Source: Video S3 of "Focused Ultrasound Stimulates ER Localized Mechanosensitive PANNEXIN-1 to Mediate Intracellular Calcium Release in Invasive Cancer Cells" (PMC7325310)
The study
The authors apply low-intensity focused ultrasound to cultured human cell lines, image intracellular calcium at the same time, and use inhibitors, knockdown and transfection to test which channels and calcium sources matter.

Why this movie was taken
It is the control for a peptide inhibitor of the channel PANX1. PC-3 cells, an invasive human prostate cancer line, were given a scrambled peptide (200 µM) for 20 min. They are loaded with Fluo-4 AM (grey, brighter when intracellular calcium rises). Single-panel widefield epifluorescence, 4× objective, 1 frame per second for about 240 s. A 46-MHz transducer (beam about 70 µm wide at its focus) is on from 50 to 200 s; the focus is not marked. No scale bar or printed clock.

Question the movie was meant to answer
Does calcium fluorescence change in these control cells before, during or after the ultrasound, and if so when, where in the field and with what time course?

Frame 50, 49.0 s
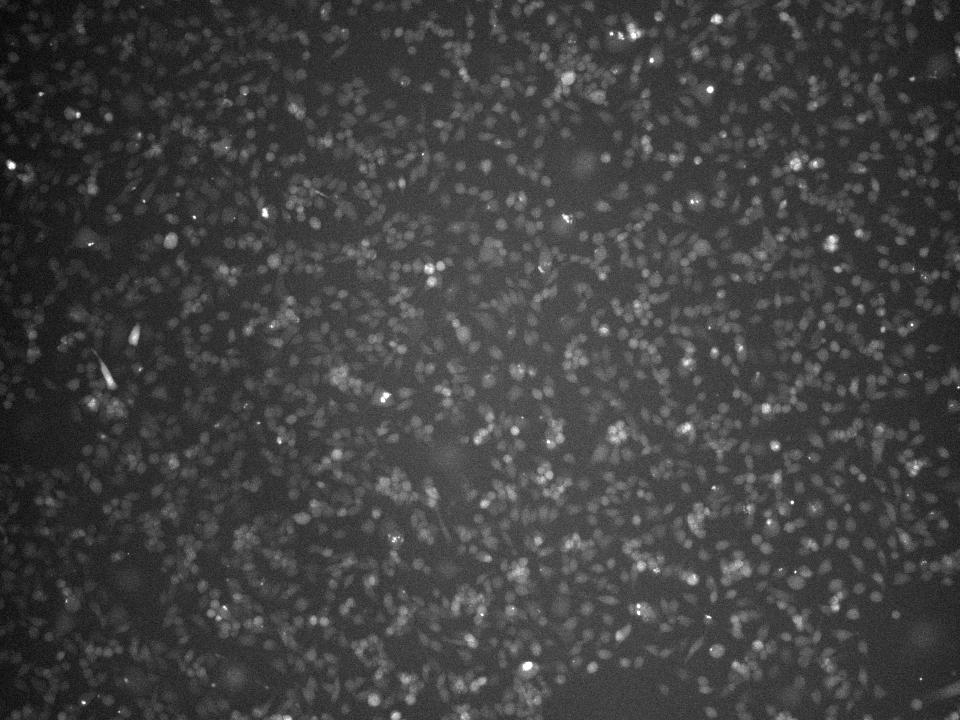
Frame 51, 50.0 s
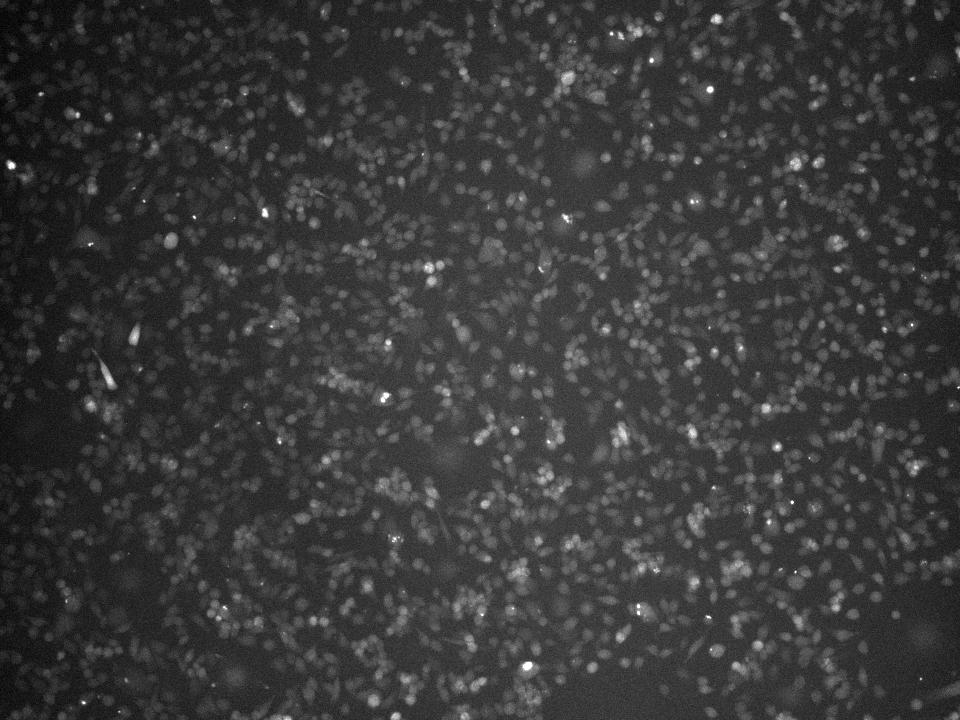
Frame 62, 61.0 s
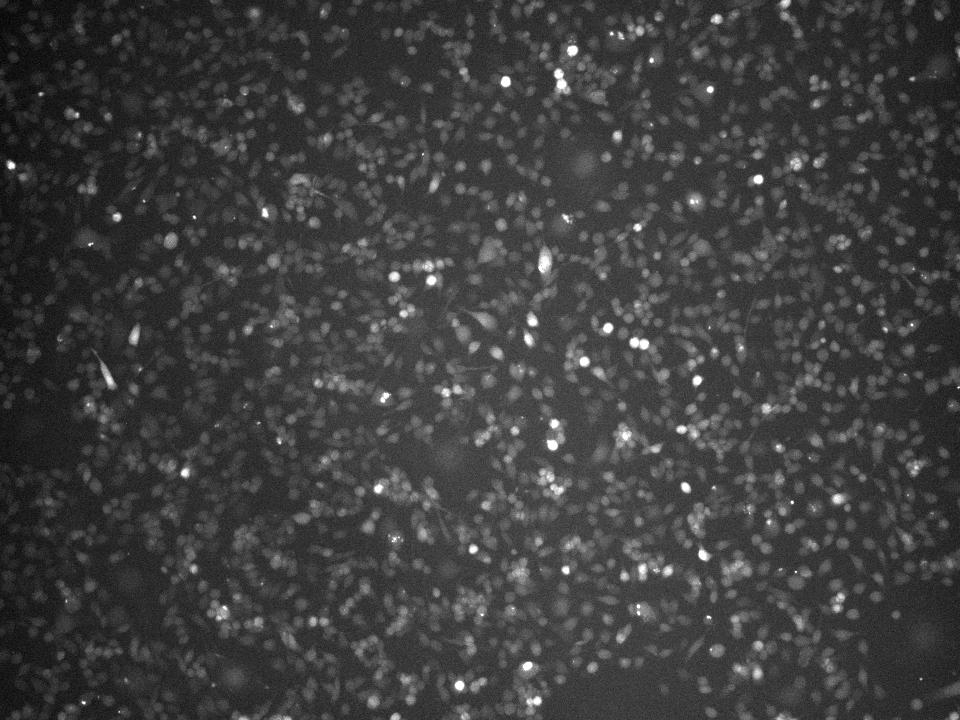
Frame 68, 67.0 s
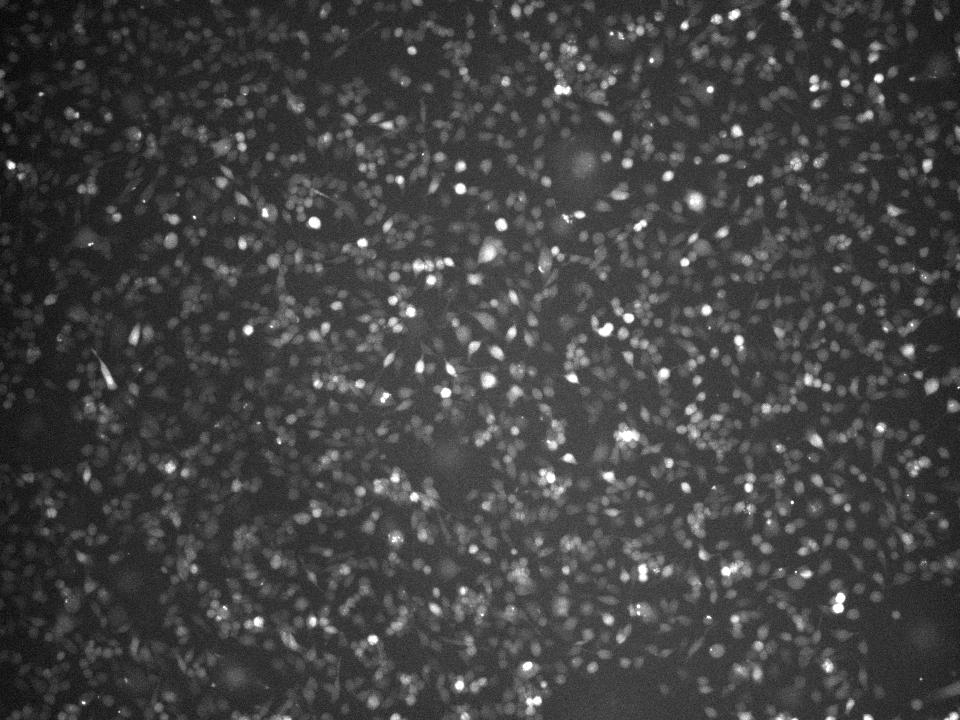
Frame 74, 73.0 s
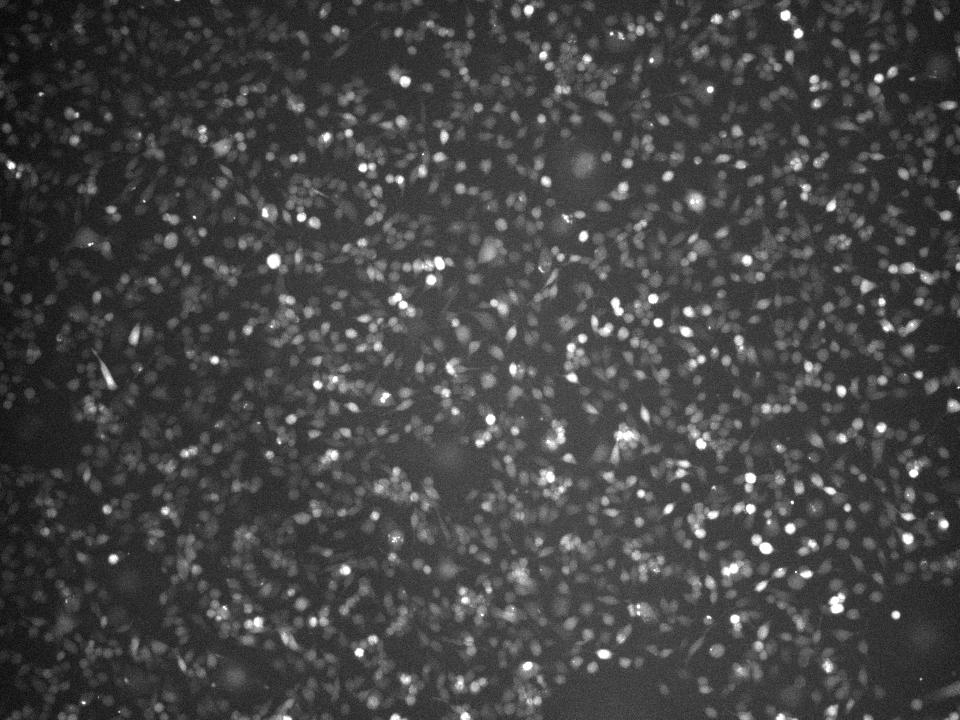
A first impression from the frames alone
Recruitment looks too fast and too wide for a messenger diffusing from one small focus; flow or distributed release may be needed. Seen: first rises at 53-54 s near the centre, scattered responders from upper to lower edge by 61 s, and a median delay between near and far cells of only 3-4 s. The field is several tens of cell widths across. Established: small molecules such as ATP diffuse at a few hundred square micrometres per second, so they cover roughly 100 µm in about 10 s and would need minutes for half a millimetre; regenerative calcium waves in other cells usually move at tens of micrometres per second. Inference: acoustic streaming could carry messenger across the field, or shear, radiation force or vibration could trigger release at many sites at once. The cluster displacement at 49-50 s shows that mechanical load is present at more than one place. This qualifies the simple diffusing-messenger account in my notes.

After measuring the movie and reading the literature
Ultrasound pushes loose cells outward across the dish
When the ultrasound starts, loose-looking cells across a field far wider than the beam shift outward from one point, and they spring partly back when it stops, which points to a dish-wide flow; whether that flow causes the fast, wide calcium rise was not tested.

No test here separates flow from ultrasound, so a causal role for flow is not shown. What is shown is a fast calcium spread and a field-wide mechanical push.

PC-3 cells given a scrambled peptide were imaged while a 70 µm beam switched on at 50 s. The reader thought calcium spread too fast for a diffusing messenger. The spread is real: 1032 of 1255 unmoved cells respond. The early edge is delayed by only 0.2 s per 100 µm, and near and far medians differ by 1 s or less. Of 19 cells called early beyond 600 µm, 16 survived inspection and rose within 8 s. Diffusion alone would need minutes. The paper already plots this: the scrambled panel of Figure S4 carries this movie's own brightness artefacts and shows no visible distance trend.

The push is what the figures cannot show. At 49-50 s clumped, loose-looking cells shift outward from one point, 92 of 94 objects, none moving as far in the control interval. At offset 87 of 92 move back by about 1 µm, while earlier intervals with ultrasound on show none. Four of five other movies repeat both, with 259 of 267 outward and 237 of 261 inward over all five PC-3 movies. HEK cells show too few movers to judge. Most cells hardly move, which argues against bending or heating, and the distances argue against the beam pushing directly. Steady streaming over the dish floor is the best reading (about 85%).

Does the flow spread the calcium? It could carry ATP or trigger release at many sites. Several measurements speak against a simple yes. Early responders are not closer to displaced clumps than chance in this movie. In Videos 4 and 5, the inhibitor movies by figure order, the push persists but 35% and 22% of cells respond. In Videos 1 and 6 onset does depend on distance and neighbours are in step, as in a relay. Apyrase and suramin nearly abolish responses, which fits relay or carried ATP. A relay at 100 µm/s would reach 600 µm in time, though it should leave a steeper slope. I give flow about 40%, relay without flow 30%, direct release without flow 27%.

Weitz and colleagues reported a 50-100 µm/s wave over more than 1 mm and credited diffusing molecules. Streaming as a calcium stimulus is known elsewhere. What remains new is the counted push and recoil in this assay, and the caution that wave speed may partly reflect the stimulus. Beads, a thin gel overlay or viscous medium, and flow without ultrasound would decide.

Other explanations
Calcium spread:
1. Diffusion from the 70 µm focus alone: rejected on time scale. About 3%.
2. ATP relay from the focus at the published 50-100 µm/s without flow: predicts 1-2 s/100 µm. Tenth-percentile slopes 0.2 [-0.0,0.4] main, 0.2 [-0.0,0.2] Video 1, 0.4 [0.1,0.6] Video 6 are shallower; the Video 6 median slope, 0.9-1.0, fits. Absolute arrival alone does not exclude 100 µm/s: 600 µm is reached in 6 s. In its favour: near cells earlier than far in Video 1 (62 v 67 s) and Video 6 (63 v 69 s); neighbour correlation 0.28 and 0.26 (null 0.07-0.08), but 0.08 in main, at null. About 30%.
3. Direct release at many sites by vibration, side lobes or reflected sound, without flow: fits scattered distant starts; untested. About 27%.
4. Flow-linked (carried messenger, or shear-triggered release; not separable here): about 40%.

The push:
5. Radiation force on clumps: a 70 µm beam should not reach 600-900 µm; side lobes unmeasured. About 5%.
6. Dish bending, heating or stage shift: should move all cells; medians 0.2 µm or less. A 0.1 µm inward shift of most cells at offset in the main movie could be a small part. About 5%.
7. Transducer moved at onset: does not predict a held shift and recoil at offset. About 3%.
8. Calcium-driven contraction: wrong order; also seen where few cells respond.

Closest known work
PMC5545605 (opened in passages), nearest: same assay and PC-3 cells; wave 50-100 µm/s, beyond 1 mm, starting 5-25 s after onset, crossing a 400 µm gap, credited to diffusing molecules; a Mylar floor was used to exclude surface waves. Same: fast, far spread. Differs: no flow measured or mentioned in the passages read, and early slopes here are shallower. Left as new: the outward push and recoil, counted.
PMC8510583 (opened in passages): streaming shear plus compression raises calcium in neurons. Same: streaming as a stimulus. Differs: cell, device, no field-wide spread.
PMC7804118, PMC9583098 (abstract openings only): streaming shear activates Piezo1; streaming used to measure adhesion. PMC5640625, PMC5874059 (openings only): ATP diffusion in astrocyte waves; flow speeding cAMP waves.
PMC7325310: source, read in passages.

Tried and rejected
First onset map gave false responders at 53 s where clumps had moved; moved cells were then excluded, but cells moving after 52 s were not, and one (761 µm at 55 s) was caught only by eye. A batch, a streak search and a slope script returned nothing or failed and were redone. Streak search: too few floating particles for flow speed; one Video 1 object drifts from x=602 to 625 px over 54-63 s.
My first recoil test was weak: in Video 6 the offset cosine 0.58 was no better than its control 0.56, and tracking against the pre-onset image showed no prompt recoil in the main movie (5.5 µm at 198 s, 5.6 at 203 s) because matched objects changed. A fixed set matched to 192-195 s resolves it. Early responders near displaced clumps: no association in the main movie. Video 5 onset slope and HEK push: too few to use.

